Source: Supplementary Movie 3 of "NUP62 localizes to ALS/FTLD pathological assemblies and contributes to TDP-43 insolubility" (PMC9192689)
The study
The authors examine NUP62, a nuclear pore protein of the FG-nucleoporin family, and TDP-43, a mainly nuclear RNA-binding protein that forms cytoplasmic inclusions in the neurodegenerative diseases ALS and FTLD. They use patient tissue, neurons, mice, flies and cultured cells; here, live human HEK293 cells co-expressing two fluorescent fusion proteins.

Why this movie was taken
It is a FRAP (fluorescence recovery after photobleaching) test of a cytoplasmic condensate containing both proteins. mRuby-NUP62 is red and eGFP-TDP-43 (wild type in this experiment) is green; overlap looks yellow to orange. Single merged confocal view, 60x objective. After a few baseline images, a region drawn on the condensate is bleached with the laser for about 500 ms, at 2.83 s on the clock, and then followed for about 2 min. The printed clock reads h:min:s and runs from 0.10 s to 2 min 2.38 s; 244 frames, so about 0.5 s apart on average. Scale bar 5 µm. A companion movie bleaches nuclear eGFP-TDP-43 as the soluble reference.

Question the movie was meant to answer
What happens to the red and green signals in the bleached part of the condensate over the next two minutes?

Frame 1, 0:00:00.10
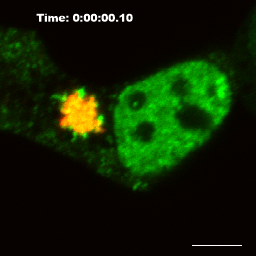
This HEK293 cell keeps most of its TDP-43 where it normally works, in the nucleus, where the protein binds RNA and regulates splicing. eGFP-TDP-43 fills the nucleoplasm and is largely absent from several round voids, almost certainly nucleoli, while the cytoplasm holds only a faint, grainy pool. NUP62 normally sits in the central channel of nuclear pores, where its disordered FG repeats help form the selective barrier. Here the mRuby-NUP62 is instead concentrated in one cytoplasmic body about 4 µm across, close to the nucleus, and no NUP62 rim is visible at the nuclear envelope at this display setting. Overexpression probably favours this, since FG repeats are cohesive.

TDP-43 is enriched throughout the same body, but small TDP-43-rich, NUP62-poor patches stud its edge, so the two proteins are not uniformly mixed. The lobed, ragged outline differs from the rounded shape surface tension gives a simple liquid drop, suggesting a stiff material or a cluster of smaller units; shape alone cannot decide.

The bleach at 2.83 s will test this. Mobile molecules would exchange with unbleached neighbours and refill the spot, whereas tightly bound ones would leave it dark. For now the condensate is intact and unbleached, providing the baseline for both proteins.

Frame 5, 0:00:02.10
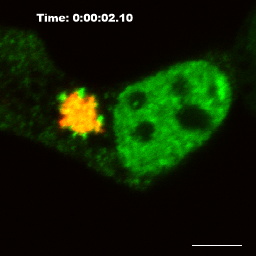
The condensate's NUP62-rich core holds its shape over these two seconds, keeping the same lobes and notches. Its TDP-43 signal stays within a few per cent, so that baseline is stable; NUP62 is equally steady at the edge, but the core is saturated and could hide a change. None of this makes the body solid: molecules can exchange within an unchanging outline, which only the bleach will reveal.

The TDP-43-rich material at its edge is less static. On the side facing away from the nucleus, one patch carries a wisp reaching about 1.5 µm into the cytoplasm. The wisp dims, reaches out again, and by about 1.6 s has drawn in, leaving a compact patch. A second patch on one flank loses a similar thin tail at the same time. Such flickering fits thin, flexible extensions or small particles touching the patch and moving out of the optical section better than a fluid drop rounding up smoothly. The other edge patches stay in place and do not visibly blend into the core, so they are probably attached but distinct in composition.

The faint TDP-43 grains in the cytoplasm rearrange from image to image, consistent with small, mobile assemblies, though noise contributes. Nuclear TDP-43 shows no clear change.

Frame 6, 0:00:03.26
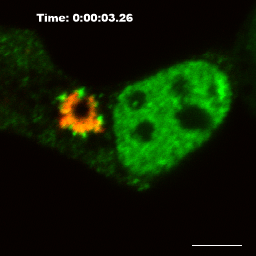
The laser has just destroyed both fluorophores in a spot about 1.9 µm across at half depth inside the condensate. The NUP62 and TDP-43 molecules are presumably still there but no longer visible, since the outer lobes and notches have kept their places. At the centre only about 5% of the TDP-43 signal is left, and the border rises over roughly half a micrometre, so neither protein refilled the spot appreciably during the bleach. It is too early to judge slower exchange.

The unbleached rim has also lost signal, about a fifth of its TDP-43, and most next to the spot. Where NUP62 was not saturated it fell by a similar amount with distance, so the rim's shift toward NUP62 is mostly a display effect. Similar losses of two different proteins, graded with distance, fit the blurred edge of the laser better than TDP-43 alone moving through the beam, though brief exchange is not excluded. The edge patches dim less, and nuclear TDP-43 is essentially unchanged, so the loss is local.

The outer TDP-43 patch looks slightly drawn out again, as expected if its extension simply flickers.

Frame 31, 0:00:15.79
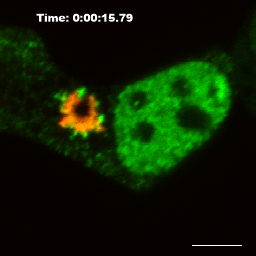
Both proteins are exchanging very slowly, if at all, inside the condensate. Almost 13 s after the bleach, only about 1% of the lost TDP-43 signal has returned to the centre of the spot. NUP62 there has brightened slightly, by at most about 4% of what was lost; this could be a tiny mobile fraction or bleached mRuby partly switching back on. Freely diffusing proteins would cross this distance in about a second or less, so most NUP62 and TDP-43 here are probably held by multivalent contacts, making the interior gel-like or solid. A very viscous liquid or slow unbinding could still produce recovery later.

The rim hasn't regained its lost TDP-43 either. Rapid replenishment from the sparse cytoplasmic pool is therefore unlikely.

The lobes keep their shape and do not flow inward. Most TDP-43 edge patches stay attached, while the outermost one begins to stretch away from the body.

In the cytoplasm far from the nucleus, a small NUP62-containing particle shows up for about a second at 3.3–4.3 s, and one appears again at about 12.8–13.8 s. NUP62 is therefore not confined to the large body, and small NUP62 assemblies pass in and out of the optical section. TDP-43 grains also keep rearranging, so the condensate's stillness is not shared by the whole cytoplasm.

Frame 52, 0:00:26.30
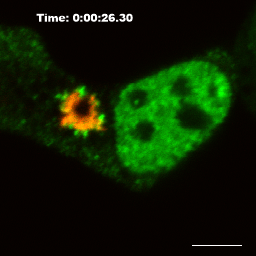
The condensate is still not refilling, about 23 s after the bleach. The spot is as dark for both proteins as it was 10 s earlier, and its border has not visibly softened or closed inward. Bright NUP62- and TDP-43-containing material lies right next to it, so the missing step is movement within the condensate, not just supply from the cytoplasm. A spot this size staying empty this long puts effective diffusion well below 0.01 µm²/s, far slower than for typical soluble proteins. That further favours a gel-like or solid network, although slow unbinding over minutes remains possible. Because both proteins are held, they may share one network, but this movie cannot show which traps the other.

The rim's lobes and most TDP-43 edge patches keep their arrangement. The outermost patch is the exception: it has stretched from a compact blob into a body with a lobe reaching about 0.3 µm farther from the core. TDP-43 material at the edge can therefore change shape within seconds while the bleached core does not, perhaps because it is held only at its base. Meanwhile, cytoplasmic TDP-43 grains keep rearranging.

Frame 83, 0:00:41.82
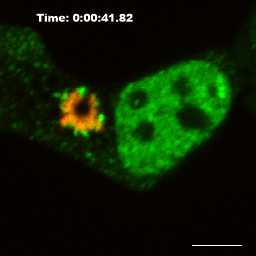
The condensate still holds NUP62 and TDP-43 in place. About 39 s after the bleach the spot is as dark as before for both proteins, and its border has not closed in. That tightens the earlier limit: if diffusion alone controlled refilling, it would have to be slower than a few thousandths of a µm²/s. Most molecules therefore probably stay bound to their neighbours for longer than this, although release over minutes is not excluded.

The unbleached rim now looks richer in TDP-43 relative to NUP62, but only because NUP62 is dimming: where it can be measured it has fallen by about a fifth since the bleach, while rim TDP-43 is level. The dilute NUP62 in the cytoplasm has dimmed similarly, so mRuby is fading under repeated imaging across the cell, and neither TDP-43 uptake nor NUP62 release is needed. The thin NUP62-rich tip nearest the nucleus has lost about half its signal, more than fading explains, so it may also have shifted slightly or left focus.

The TDP-43 edge patches stay attached without spreading into the core, while cytoplasmic grains keep rearranging.

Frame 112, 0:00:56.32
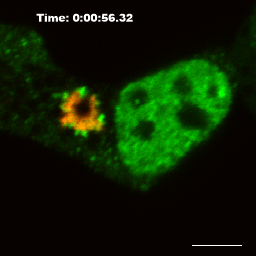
The condensate still keeps both proteins where they were. Some 53 s after the bleach, the spot has the same width and darkness, so binding within the core must outlast most of a minute for the bulk of NUP62 and TDP-43. The faint NUP62 haze inside it has not grown since about 16 s, so most of it is probably incompletely bleached or out-of-focus protein. The rim's TDP-43 signal is level while its NUP62 keeps fading, so its changing balance still reflects mRuby bleaching, not TDP-43 joining from outside.

What changes is at the edge. Two neighbouring TDP-43-rich patches on one flank, separated by a clear notch until now, begin to close up at about 50 s, and TDP-43 signal starts filling the notch. They may be bending together or receiving new TDP-43 material between them; whether they truly fuse cannot be told yet. The other patches stay anchored.

In the cytoplasm between the condensate and the nucleus, a bright TDP-43 grain appears at about 49 s. It jitters and flickers within about a micrometre and is still there, somewhat dimmer, 7 s later, if these sightings are one particle. Small TDP-43 assemblies can thus last for seconds while moving, beside a condensate whose interior stays fixed.

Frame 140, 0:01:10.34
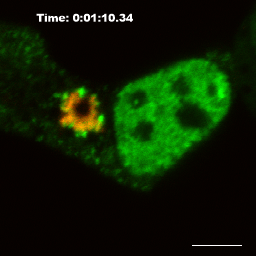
The condensate's core still isn't renewing its NUP62 or TDP-43, now 67 s after the bleach. The spot has the same darkness and width. If most molecules were releasing and being replaced with a half-time near one minute, about half the signal would be back; only about 2% of the lost TDP-43 is, so the dominant bonds probably last many minutes. Any mobile fraction must be small.

Most TDP-43 edge patches, including the bright one facing the nucleus, keep their places. The neighbouring pair on one flank has drawn closer, and TDP-43 now fills much of the notch between them, although their two tips remain distinct. A liquid pair would be expected to round into one drop, so partial contact between stiff or anchored patches is more likely. These patches were not the bleach target, so TDP-43 could be turning over inside them unseen.

The rim's NUP62 has lost about a third of its signal since the bleach with no loss of rim TDP-43, continuing the mRuby fading.

Around this fixed body, TDP-43 grains brighten and disappear within seconds, so the surrounding cytoplasm remains dynamic. Nuclear TDP-43 keeps its overall distribution.

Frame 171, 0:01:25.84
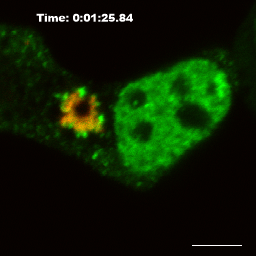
The condensate is still not exchanging its bleached NUP62 and TDP-43 for bright molecules. About 83 s after the bleach, the spot keeps its width and darkness, with no brightening creeping in from the rim. This strengthens the case for a network whose bonds mostly outlast the recording so far. The lobes and most TDP-43 edge patches stay in place too, and the pair on one flank is now joined along most of its length.

A small NUP62-containing particle is again visible in the cytoplasm, well away from the nucleus and the condensate, in the region where brief ones flashed by earlier. It appears at about 1:20 and this time stays in view, moving by about a quarter of a micrometre, at most about 0.6 µm, between images. TDP-43 at the particle is no brighter than in the grains around it, so whether it carries TDP-43 is unclear. It was not seen leaving the condensate, so it probably drifted into the optical section. It shows that a small assembly can move as a unit while molecules in the large one stay put.

Near the nucleus, TDP-43 grains keep appearing and shifting within seconds.

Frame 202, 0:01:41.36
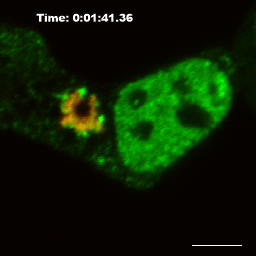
The condensate's core still holds its NUP62 and TDP-43 in place: about 98 s after the bleach, the spot is as wide and dark for both proteins as before, with only about 2% of the lost TDP-43 back at its centre. If even a one-fifth return had been missed, a single-step exchange would need a half-time of about five minutes, so the real value is probably much longer. That fits a network held by many contacts per molecule, where one bond breaking rarely frees the protein. The edge patches also stay anchored, with the pair on one flank still joined.

The small NUP62-containing particle keeps jittering in the distant cytoplasm, shifting overall by about 1.5 µm from where it appeared. It is last clear at about 1:37 and is then lost. It probably moved out of the optical section, though dispersal is possible. TDP-43 grains beside the nucleus still come and go within seconds.

Within one presumed nucleolus, a tiny TDP-43 focus persists throughout this interval. It may be a pocket of nucleoplasm or a small body within the nucleolus; its persistence alone doesn't mean its molecules are immobile.

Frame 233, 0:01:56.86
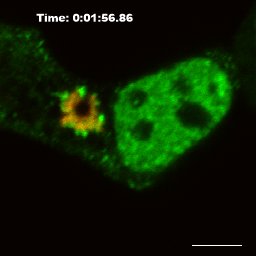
The condensate keeps its bleached NUP62 and TDP-43 locked in place to almost the end of the recording. At 114 s the spot is as wide and dark for both proteins as before, and the lobes haven't moved. This answers the movie's question: neither protein substantially recovers, so most of both behaves as a gel-like or solid assembly rather than a freely mixing liquid. About 2% of the lost TDP-43 is back; NUP62 allows up to about 8% after correction for fading.

The companion bleach of nuclear TDP-43 sharpens the contrast. There about half of the lost signal returns in roughly 20 s and about 90% by this time, although even nuclear TDP-43 is slowed, probably by binding RNA and other partners. One alternative remains: the intense pulse could have crosslinked protein in this dense material, which the nuclear control cannot fully exclude.

At the edge, the two TDP-43 patches that had closed up on one flank separate again, with the notch reopening at about 1:45–1:50. They therefore touched or bent together reversibly and did not coalesce like liquid drops. TDP-43 grains beside the nucleus still shift within seconds. The nucleus remains full of TDP-43, so this trapping has not visibly depleted it here.

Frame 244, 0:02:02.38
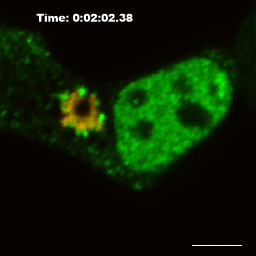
The condensate ends the recording with its bleached NUP62 and TDP-43 still unreplaced, about 119 s after the pulse. The spot's darkness is unchanged for both proteins, and the TDP-43 border has neither moved inward by more than about 0.02 µm nor measurably softened. That puts effective diffusion of the bulk TDP-43 at roughly 0.0001 µm²/s or less, which extends the case for a gel-like or solid core. What happens over many minutes remains untested.

The outermost TDP-43 patch still carries a thin wisp pointing away from the nucleus. It has been there for most of the recording, varying in length but keeping its base and direction, so it is probably a flexible, anchored extension rather than a liquid drop rounding up. The two patches on one flank remain separate.

Around the condensate, TDP-43 grains keep rearranging within a second or so. Their movement shows that whole particles are mobile; exchange of molecules was tested only at this one bleached spot.

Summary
This HEK293 cell keeps most of its TDP-43 in the nucleoplasm, but some gathers with NUP62 in a lobed cytoplasmic body about 4 µm across. In other work overexpressed NUP62 aggregates in the cytoplasm by itself, and TDP-43's prion-like domain is needed to join it [PMC9733332]; this movie tests neither. Before the bleach (0.10–2.10 s) the core held its shape, with TDP-43-rich, NUP62-poor patches on its edge. The pulse at 2.83 s left a spot about 1.9 µm wide dark for both proteins by 3.26 s. The rim lost about a fifth of its TDP-43 and a similar share of measurable NUP62, probably through the blurred edge of the laser.

The spot then stayed dark at 15.79 s, 56.32 s, 1:25.84 and 2:02.38, while the lobes kept their places. The rim's NUP62 signal fell by nearly half as mRuby faded, with a similar fall in the cytoplasm, while rim TDP-43 stayed level. Meanwhile cytoplasmic TDP-43 grains rearranged within seconds. The likeliest mechanism is a network in which each molecule is held by many contacts, so few escape within two minutes.

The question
Neither NUP62 nor TDP-43 substantially returned to the bleached part of the condensate. By 2:02.38 only about 2% of the lost TDP-43 was back at the centre. NUP62 rose slightly in the first 10 s or so and, corrected for fading, recovered at most about 8%. Bright material lay beside the spot throughout. In the companion movie, nuclear TDP-43 regained half its signal in about 20 s and about 90% by the end.

The movie answers clearly that there is no substantial recovery within about two minutes. It answers only partly what the material is: gel-like or solid fits best, but very slow exchange, a small mobile fraction or laser-induced crosslinking remain possible. It shows one condensate, with NUP62 saturated before the bleach and no condensate lacking NUP62, so it cannot show that NUP62 causes TDP-43's immobility.

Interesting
TDP-43-rich, NUP62-poor patches stay attached to the core's edge from 0.10 s to 2:02.38, yet some change shape. The outermost stretches out a wisp, and two neighbours close up from about 0:50 and part again at about 1:45–1:50 without coalescing. They could be a second, stiff phase, growth sites or docked granules. I am confident of the movements, unsure what the patches are. Bleaching single patches would test TDP-43 turnover, and stress-granule markers or RNA staining would test identity.

Small NUP62-containing particles appear far from the condensate: briefly at 3.3–4.3 s and about 13 s, then from about 1:20 to 1:37. They could be precursors that feed larger bodies, or vesicle-associated cargo; whether they carry TDP-43 is unclear. The sightings are sure, the role a guess. Fast volumetric imaging with separate channels, with and without microtubule depolymerisation, would help.

A tiny TDP-43 focus persists inside one presumed nucleolus throughout. It could be a nucleoplasmic pocket or a body with nucleolar RNA. Its persistence is clear, its nature uncertain. Optical sectioning with nucleolar markers, plus endogenous TDP-43 staining to check for an overexpression effect, would decide.

